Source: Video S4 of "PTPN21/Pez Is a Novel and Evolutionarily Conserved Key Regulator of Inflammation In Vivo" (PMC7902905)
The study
The authors wound the epithelium of living Drosophila embryos with a laser, film the macrophages, and test what the protein Pez does in these cells. Pez has an N-terminal FERM domain and a PTP-type phosphatase domain.

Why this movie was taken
It compares Pez constructs put back only into macrophages of Pez mutants. Three stage 15 embryos are stacked. Top: Pez2 (a deletion mutant). Middle: Pez2 with full-length Pez (UAS-Pez). Bottom: Pez2 with Pez lacking the FERM domain (labelled UAS-Pez dFERM). There is no wild-type panel. All macrophages express cytosolic GFP (grey); dark holes in their cell bodies are vacuoles. The epithelium is not labelled. The dashed outline in the first and last frames marks the wound perimeter; the caption also mentions an asterisk at the wound centre in the first frame, not evident in the frame supplied. Spinning disc confocal, one image every 30 s, starting just after wounding; the clock runs from 00:00 to 60:00 (min:s). Scale bar 20 µm.

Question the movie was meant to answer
How do macrophages behave around a laser wound over the following hour, and does this differ between the three genotypes?

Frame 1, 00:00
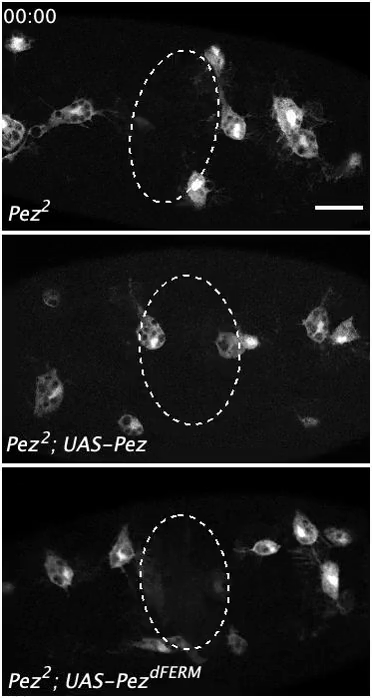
Macrophages (hemocytes) in these stage 15 embryos patrol the thin space beneath the epithelium, crawling on actin-rich lamellipodia and engulfing dying cells. From other work, a laser wound triggers a calcium wave in the epithelium that activates the oxidase Duox (PMC3629559). The resulting hydrogen peroxide was first called an attractant; later work sees it rather as an activator that, through Src42A and the receptor Draper, lets macrophages respond to other damage cues (PMC4503800). Pez could act in this sensing, in moving, or in staying at the wound. Putting it back only in macrophages tests whether they need it themselves, and the dFERM construct tests whether the FERM domain, probably a membrane-targeting or docking module, is required.

At 00:00 recruitment has barely had time to begin, so this is close to the resting distribution. The wound interior is almost empty in all three embryos, with a few macrophages already at its margin, most clearly in Pez2 and the full-length rescue, and others scattered beyond. Many cell bodies contain dark vacuoles, probably phagosomes from earlier corpse uptake, so Pez2 cells seem able to engulf. Mutant cells also extend fine protrusions, so loss of Pez has not abolished them. Eight or nine cells are visible in each embryo, but their positions differ, so later arrivals must be judged against each embryo's own baseline.

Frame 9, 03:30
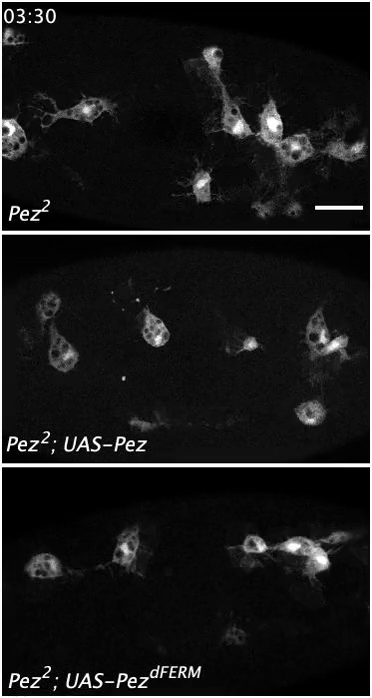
The macrophages are starting to polarise and crawl, but none of the three embryos has yet filled its wound. This early lag fits a cue that must spread and be sensed before cells commit.

In Pez2, the elongated cell across the wound advances about 4 µm with a branched trailing process, and a cell beyond the opposite margin closes on its neighbour there. Loss of Pez therefore does not block movement, though whether these moves are wound-directed is still unclear. With dFERM, a small cell leads with a thin process toward the wound while those behind draw into a chain, and a cell on the other side spreads a lamella from its wound-facing edge. In the full-length rescue, one distant vacuolated cell crawls about 16 µm, touching a neighbour as it passes, the largest move so far, and fine processes outside one margin cell bead into bright fragments. The vacuolated body at the opposite margin fades to a small bright remnant. That cell may have been laser-damaged or have moved out of focus, as may the elongated dFERM cell that fades almost completely at the lower margin; its neighbour only dims. No genotype difference can be called yet.

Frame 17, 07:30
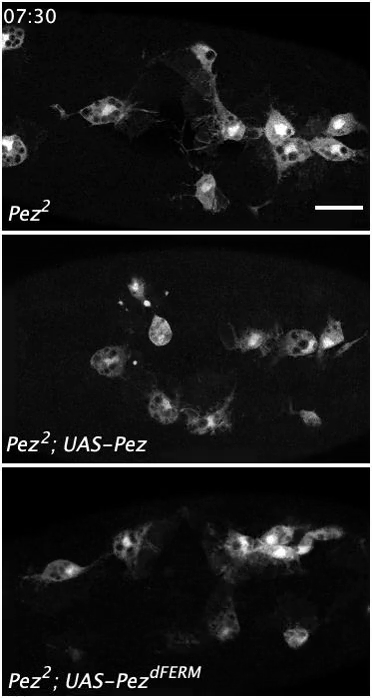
Macrophages now respond in a directed way in all three embryos: those near the wound extend protrusions into it while others crawl in behind, as expected once the cue has been sensed and, probably, Rac-driven actin assembly is biased toward it.

In Pez2, cells on opposite sides of the wound spread faint lamellae and fine processes into the gap, so without Pez they can still polarise. With full-length Pez, one vacuolated cell travels roughly 19 µm toward the wound, and two cells emerge at the lower margin, one with arms reaching inward. Farther out, two touching cells stretch a thin tether between them that then parts, resembling the contact repulsion known between embryonic macrophages (PMC4398973). With dFERM, the leading cell of the chain opens a broad lamella toward the wound and the cells behind press up to it, one crawling about 16 µm inward. On the other side a distant cell elongates and advances about 10 µm. Directed crawling therefore does not need the FERM domain.

The dim vacuolated dFERM cell brightens and opens a fan facing the wound, while the elongated cell that faded beside it is only starting to reappear. The small full-length remnant regains a spread body, favouring focus or shape change over laser damage there. Bodies still mostly ring the wound, so retention cannot be compared yet.

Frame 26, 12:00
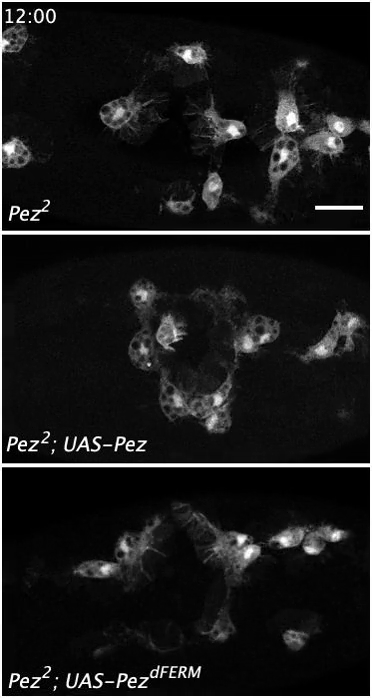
Macrophages are moving from approach to engagement: most of those near the wound now anchor at its margin and spread broad, ribbed lamellae into it, probably through Rac/Arp2/3-driven actin assembly.

The full-length rescue changes most. A vacuolated cell advances about 15 µm to the margin, a third joins the two at the lower edge, and a smooth, pear-shaped cell sprouts a ruffled edge facing the wound, so cells now almost encircle it. Nearby bright fragments vanish, and one ends up at a macrophage body, which suggests but does not prove engulfment.

In Pez2, one cell withdraws its rear process and opens a fan toward the wound, while the bridge between two margin cells thins and parts. With dFERM, a distant cell catches up with its neighbour and a clustered cell sends a long lamella along the wound, but another detaches outward.

Polarised spreading therefore needs neither Pez nor its FERM domain. The fuller ring with full-length Pez is suggestive only, from one embryo each.

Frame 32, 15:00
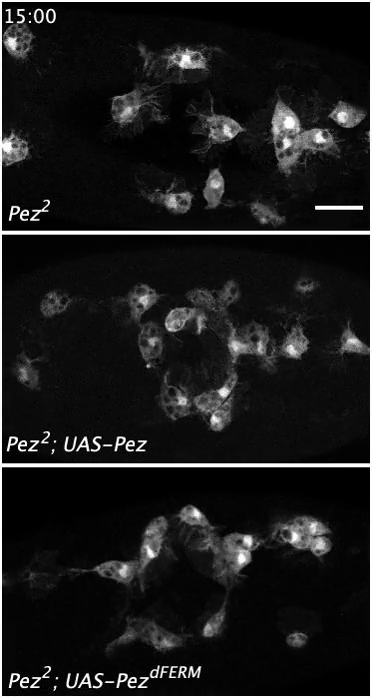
The macrophages keep anchoring around the wounds while further cells join from outside, so recruitment is still under way and is not limited to one genotype.

In the dFERM embryo, a cell body with a bright nuclear region follows its lamella into the upper margin, and the cell on the lower margin fills out behind its fan. A neighbour lengthens along the edge, so macrophages now line much of this wound too, though more thinly: they cover about 640 µm² in and around the wound, against about 930 µm² with full-length Pez and 430 µm² in Pez2.

In the full-length rescue, the touching distant pair separates and the leading cell travels about 13 µm toward the wound. A faint cell briefly reaches a process toward it, then withdraws and disappears, probably leaving the focal plane. Others become visible farther out, perhaps climbing from deeper tissue.

In Pez2, the lower cell opens a lamella toward the wound and the upper cell spreads, while one distant cell slides about 4 µm sideways out of its cluster. The central cell shortens its long process but keeps its fan: mutant protrusions still remodel.

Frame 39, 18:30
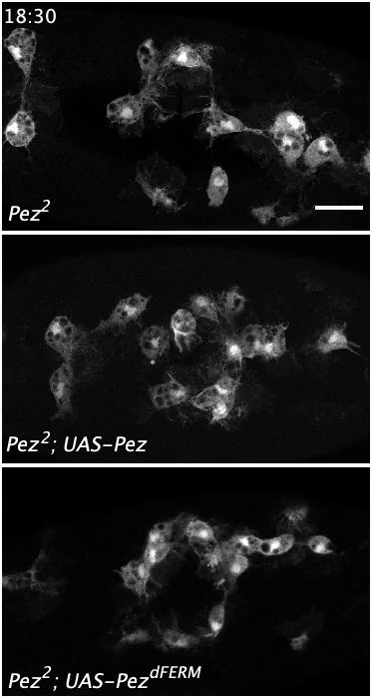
The macrophages are still recruiting, but cells at the margin and cells outside now behave differently: those at the margin mostly stay and remodel their edges, while outer cells keep crawling.

With dFERM, the distant cluster breaks up. One cell lines up behind the upper margin cells, another trails it, and a third moves outward, then flattens or leaves focus. On the opposite side, a cell pulls in its long outward process and closes on its neighbours, condensing the ring, so tight accumulation does not require the FERM domain.

In the full-length rescue, two cells advance roughly 8–10 µm, one joining the margin group. A third elongates away from the wound, while a far cell crawls about 14 µm to touch its neighbour, so attraction is not uniform.

In Pez2, the central cell extends a fine process toward the upper cell, probably contacting it, and a vacuolated body fills out beside that cell. The lower cell thins into a ribbed lamella. Mutant cells engage too, but their ring looks more open; starting density could explain this.

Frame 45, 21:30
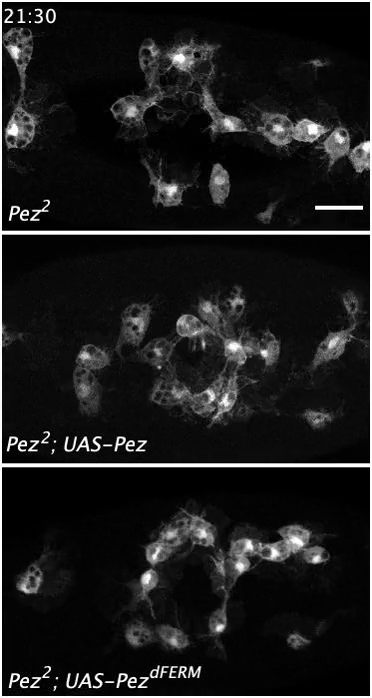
The macrophages with full-length Pez or dFERM are consolidating around the wound, with inward movement continuing behind them. Neighbours remain connected while clearing a rounded central space, probably following the damaged epithelial edge.

With full-length Pez, the distant pair travels roughly 10–17 µm toward the wound, the leading cell faster, while lower-margin cells pack together into an almost continuous ring. Not every cell is drawn in: the outer cell on the opposite side elongates toward a newly visible neighbour.

With dFERM, the cell that had flattened farther out fills in and moves about 10 µm to join the chain, so it had not left. A left-margin cell narrows and strings a thin process toward the lower group, whose vacuolated body re-forms. Joining and holding the margin still seem independent of FERM.

In Pez2, the lower cell draws its broad lamella into a compact body with one process, and margin cells keep meshing fine protrusions. The outer pair slides apart into a chain: one cell edges inward, but its partner and the next cell move outward 7–8 µm. That suggests weaker directional bias, or ordinary contact-driven spacing.

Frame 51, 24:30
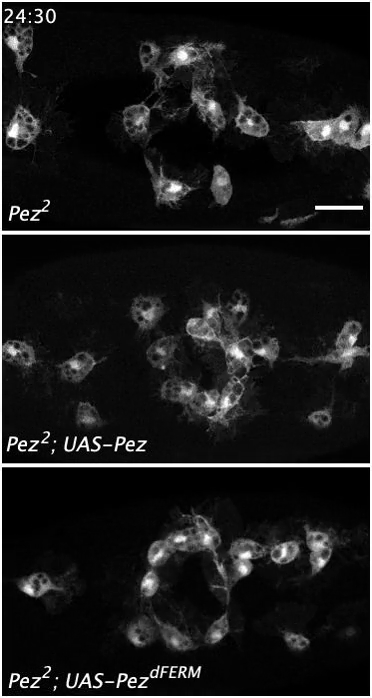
The macrophages are now sorting into two groups: an inner set that holds the wound margin, and outer cells whose direction depends partly on whom they touch.

In Pez2, the chain splits. Its two innermost cells crawl inward about 10–12 µm, the first shortening its leading process, while the cells behind bunch together, the foremost spreading a lamella into the new gap. Mutant cells can therefore still make sustained wound-directed moves, which weakens my earlier suggestion of poor directional bias.

With dFERM, margin cells link by fine processes into a nearly closed ring, but one chain cell slips about 9 µm outward while the two beside it shift only 2–4 µm. With full-length Pez, the ring holds, yet a touching pair outside it separates, one cell backing about 6 µm outward and the other sliding about 12 µm mainly sideways. Two outer cells collide on the other side, one stretching a long process toward the wound. Outward movement thus occurs in both rescue genotypes, probably from contact repulsion competing with attraction. Pez2's ring remains the most open.

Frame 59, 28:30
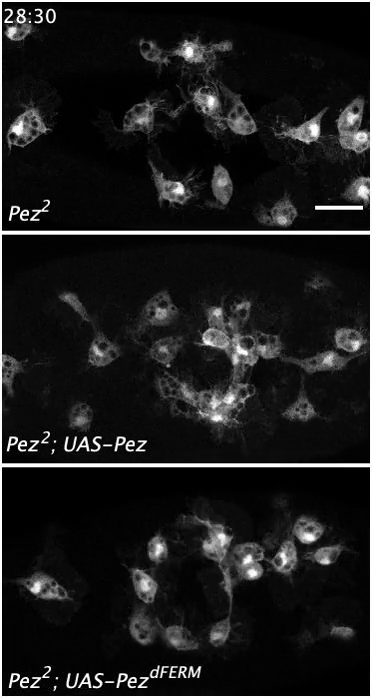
The macrophages with full-length Pez keep recruiting behind a tightly packed lower margin, whereas the dFERM ring loosens as its cells redistribute along the edge.

With full-length Pez, a cell on the near side advances about 12 µm toward the wound, and a newly visible cell elongates onto its trailing side. Opposite, the collided pair resolves: the inner cell stretches a process to the margin group while its partner rounds up. A cell below them crawls inward about 8 µm, reaching a process toward the stretched one.

With dFERM, one upper-margin cell slides along the edge against its neighbour, opening a gap, so the nearly closed ring was not stable. The outer chain pair splits, one cell moving some 8 µm outward, then both turn back inward. This suggests contact repulsion interrupts attraction without abolishing it.

In Pez2, the chain leader detaches and advances only about 4 µm. One margin cell moves roughly 5 µm inward to touch the central cell, while the left cell's link to the upper group is lost. Pez2 cells still engage, but as a looser network.

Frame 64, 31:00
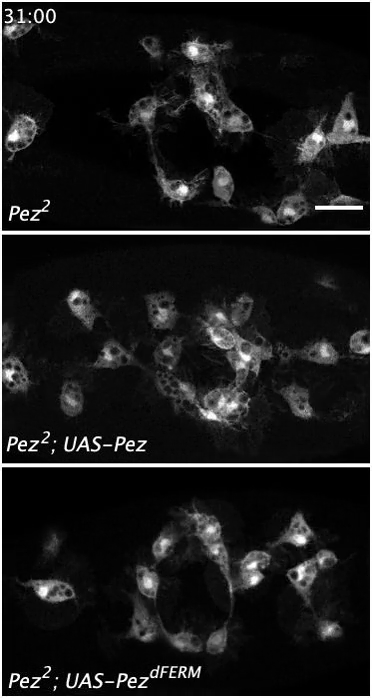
The dFERM macrophages re-link into a nearly closed ring, so the loosening I noted at 28:30 was short-lived. Two upper-margin cells stretch into single file along the edge. Their branched tip extends toward the left-margin cells, while thin processes bridge the lower gaps. Ring cells are therefore dynamic, and holding the margin still does not appear to need FERM. Outside, a chain cell briefly contacts the neighbouring pair, then moves about 7 µm away, partly sideways, as contact repulsion would allow. Another then reaches a process toward that pair, so inward attraction persists.

With full-length Pez, the distant cell lets go of its neighbour and rounds up. The neighbour edges about 3–5 µm inward, its process now reaching the margin group. The lower-margin cells pack into a dense, rounded vacuolated mass, while another outer cell drifts outward.

In Pez2, the lower cell's process reaches the left cell, and the upper cells mesh more closely, so this network is tightening too. The chain leader, however, loses its wound-facing process and shifts sideways, so recruitment from that side has paused.

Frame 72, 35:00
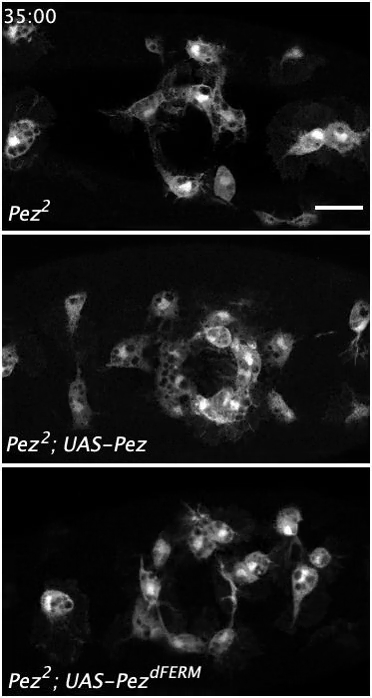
The macrophages with full-length Pez now form the most complete ring. The margin cells merge into an almost continuous collar around a rounded space crossed by faint processes. One outer cell travels about 18 µm inward: it stretches between the ring and its outer neighbour, then lets go, leaving a thin fibre, as expected when rear adhesions release. On the opposite side, a cell moves in about 3 µm and broadens against the collar. Two cells farther out stretch thin processes until they meet, so not every cell is attending to the wound.

The dFERM ring opens again. The two upper-margin cells shorten from single file into a compact clump, letting go of a branched process strung along the open side. The inner cell of the neighbouring pair lies against this process, so it may be that cell's front rather than an arm of the lower group. Ring cells stay nearby, so holding the wound and keeping it closed look separable.

In Pez2, the left cell stretches to join the upper cells in one meshed arc. Mutant cells can thus pack too, though gaps remain below, and a small vacuolated cell above the arc is shrinking. Outside, a follower packs against the stalled chain leader, with little inward gain.

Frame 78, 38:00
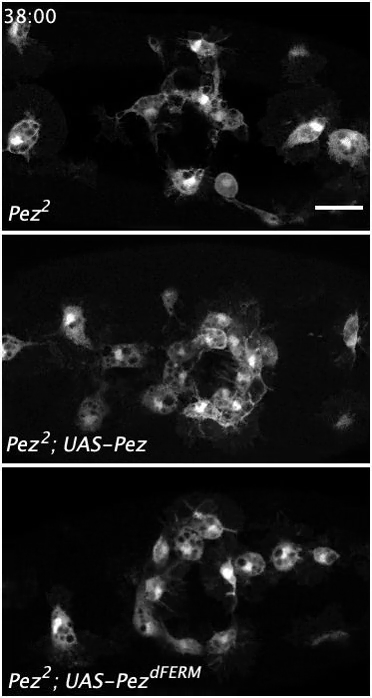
The macrophages with full-length Pez keep packing around the wound: one outer cell closes about 7 µm onto the collar. Opposite, the stretched outer pair parts; the lower cell then briefly reaches a process to the cell nearest the collar, whose inward progress stalls. Another outer cell shrinks and vanishes as fine membrane loops spread from the collar, probably leaving the focal plane, though it could have slid beneath its neighbours.

With dFERM, a cell from outside takes a place in the open side of the ring: the inner member of the neighbouring pair draws its body about 5 µm into the branched process within roughly a minute, rounds up there, and separates from the vacuolated cell behind. A front laid down on the margin first and a body that follows is how a crawling macrophage advances, and it shows that recruitment into the ring continues without FERM. The upper cells briefly tether to the newcomer, but gaps remain. Behind, a vacuolated cell crawls roughly 13 µm into line, while another fades.

In Pez2, the lower cell's arms first reach up both sides of the wound, then break or thin to nothing, reopening the network, and the stalled pair separates. A distant cell nevertheless reaches a process to the rounded cell beside the wound, so mutant cells still approach.

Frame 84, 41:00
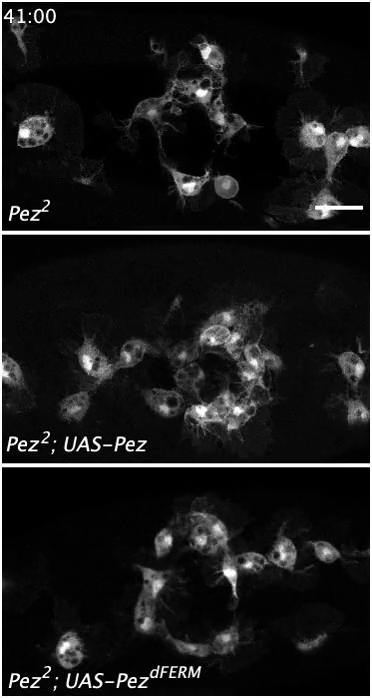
The macrophages hold the wound margins in all three embryos, while contacts reshape the cells outside. In Pez2, the network I saw reopen at 38:00 re-links on one side: the left cell strings a thin process down to the lower cell, which spreads concave arms toward the upper group, the other arm stopping just short of the side cell. Mutant cells can therefore almost enclose the wound, though through slender bridges, while the small cell above them dwindles to a remnant. Outside, the stalled leader rounds up and neighbours crowd behind it without inward gain, while the process to the rounded cell is lost.

With full-length Pez, three outer cells meet at one point. The upper crawls about 18 µm to it, the lower then shifts some 7 µm outward, and the innermost stays tethered as its front reaches the collar. This probably reflects contact responses competing with wound attraction. One collar cell moves about 5 µm inward, narrowing the central space.

With dFERM, the wedged margin cell bridges briefly to the lower group, then links to the compacting upper cells. A distant cell rounds up and moves about 10 µm sideways.

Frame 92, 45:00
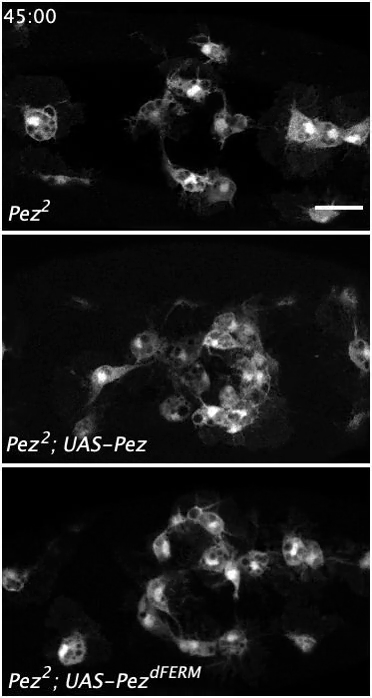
The macrophages are still holding the wounds, but the groups rearrange as cells trade places along the margin. With dFERM, the upper clump splits: one vacuolated cell draws down about 10 µm toward the wedged cell, while its partner stays behind, tethered briefly before the link thins. That compaction was therefore temporary, and the move reinforces the wound's upper margin. Outside, two chain cells close on each other, the farther one moving inward.

With full-length Pez, the three-cell meeting comes apart. The lower cell retreats about 12 µm, stretching a tether to the elongated middle cell, whose front now reaches toward the innermost cell. This fits contact repulsion, with wound attraction probably biasing the middle cell. Within the collar, outward-facing spikes retract and one cell rounds into the central space.

In Pez2, the strand to the lower cell persists and thickens, and the smooth round cell spreads against it. Side-margin cells hang from the upper group by a thin process. The remnant of the small cell beside the upper group now disappears, whether by leaving focus, moving deeper or dying, so this network is losing a member rather than gaining one. Outside, the stalled cells line up and spread without clear inward gain.

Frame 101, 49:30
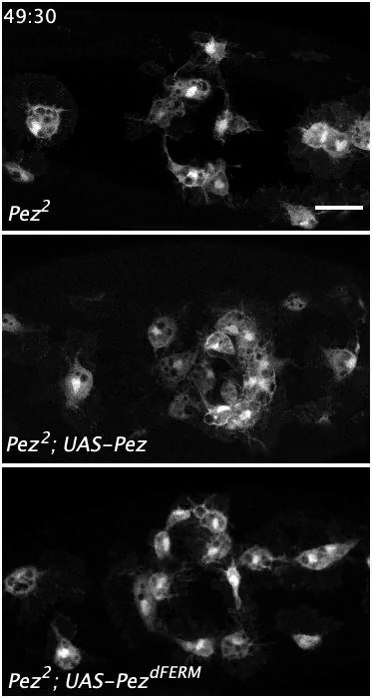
The macrophages at the wound edge stay in all three embryos, while outer cells keep retracting and re-spreading, so this looks like maintenance with slower recruitment.

With full-length Pez, the collar holds around its central space. Outside, the middle cell withdraws its inward process, rounds up and moves about 11 µm outward. Its released neighbour shifts about 6–7 µm, but the collar drifts the same way, so it gains only about 3 µm on the wound. The attraction I suggested for the middle cell at 45:00 did not persist. On the opposite side, an outer cell approaches by about 8 µm.

With dFERM, the cell that had drawn down returns to its upper partner, so that reinforcement of the upper margin was brief. Behind, a newcomer meets the chain pair, and the group stretches outward.

In Pez2, the strand to the lower cell persists and the upper cells pack closer. A margin cell extends a fine process toward the stalled leader, which then abruptly withdraws its lamella, its body falling back about 8 µm, probably contact repulsion. Across the wound, another cell contracts and moves about 12 µm outward.

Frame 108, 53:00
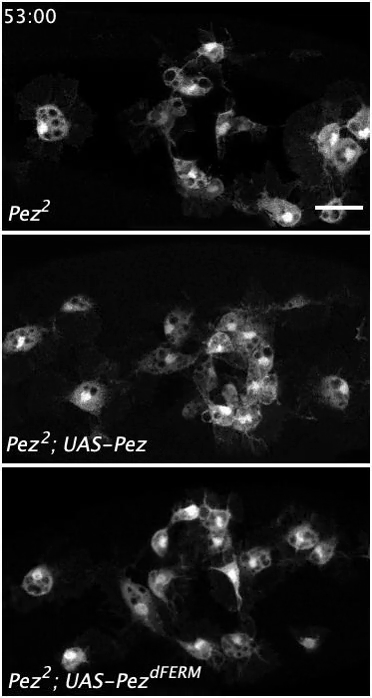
The macrophages still hold the wound edge in all three embryos, while modest inward movement continues outside, so recruitment has slowed but not stopped.

In Pez2, an outer cell crawls about 8 µm inward, spreading a lamella toward the lower margin group, as a vacuolated cell appears behind it. The stalled cells instead spread a broad wound-facing sheet while their bodies shift outward: extending a lamella and advancing are separable. The fine strand between the top and side-margin cells is lost, leaving that side open.

With full-length Pez, the collar persists. Two cells beyond it move inward roughly 7–9 µm, while the cell opposite rounds up and slides about 13 µm sideways. A cell against the collar stretches outward, so inward bias is not universal here either.

With dFERM, the wedged cell briefly meets the upper group, then opens into a triangular fan. Outside, the chain's tether parts, and the stretched pair shortens, rounds and separates, probably contact repulsion. A cell opposite advances about 6 µm.

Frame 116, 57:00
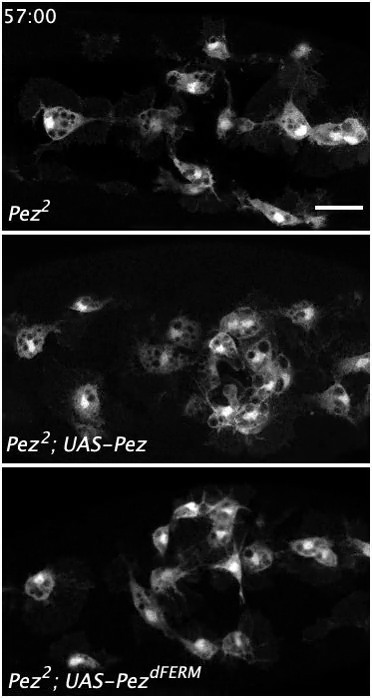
The macrophages are still being recruited nearly an hour after wounding, and the clearest advance is now in Pez2. Its stalled leader crawls about 14 µm toward the wound. A fine thread links it to the side-margin cell as it draws its neighbours from a clump into single file. The broad sheet at 53:00 therefore preceded a delayed advance, so this stall was reversible and the cells had not lost responsiveness. The side-margin cell sends a long process back up toward the upper cells, partly restoring the lost link. Across the wound the network weakens instead: the left margin cell loses contact with the upper cells and hangs on only by its strand to the lower cell, while the distant cell beyond polarises and its process reaches this cell from behind.

With full-length Pez, the collar holds. One outer cell briefly spreads several arms, then retracts them without clear inward gain, while the stretched cell beside the collar rounds up.

With dFERM, the wedged cell narrows and presses against its outer neighbour, its tip still short of the lower group. The outer pair packs together behind it and one small cell fades, probably leaving focus.

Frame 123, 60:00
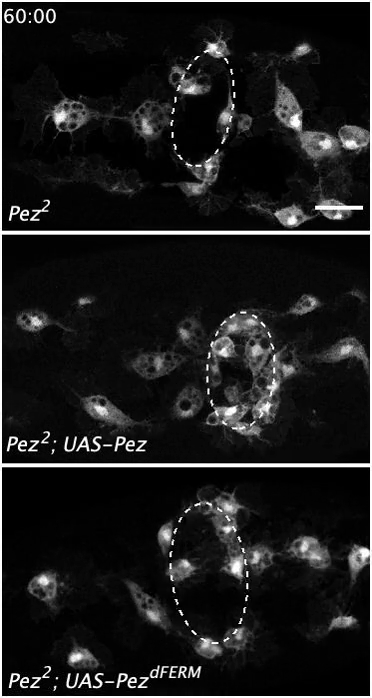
The macrophages finish the hour at different densities around the wound, and the outlines now allow comparison. With full-length Pez, about eight to ten cells crowd inside or on the perimeter around a small central space. Outside, one cell crawls inward about 6 µm and a vacuolated cell fills out beside the collar, while another shrinks and disappears, probably leaving focus.

With dFERM, roughly six cells are strung along a somewhat larger outline. The left-margin cell separates from its elongated neighbour and moves about 8 µm inward, while the wedged cell retracts its tip, widening the lower gap. Pez2 has only about four cells at the edge. Its left margin cell breaks its last strand to the lower cell, rounds up still joined to the distant cell behind it, and ends outside the outline, and the advancing leader loses its thread to the wound and turns aside, though the lower cells gather onto the margin.

Macrophages now cover about 1,000 µm² in and around the wound with full-length Pez, 620 with dFERM and 350 in Pez2. My repeated conclusion that holding the margin is FERM-independent addressed ability only. Efficient accumulation may need Pez and its FERM domain, perhaps to couple damage signalling to directed migration. One embryo each cannot establish this.

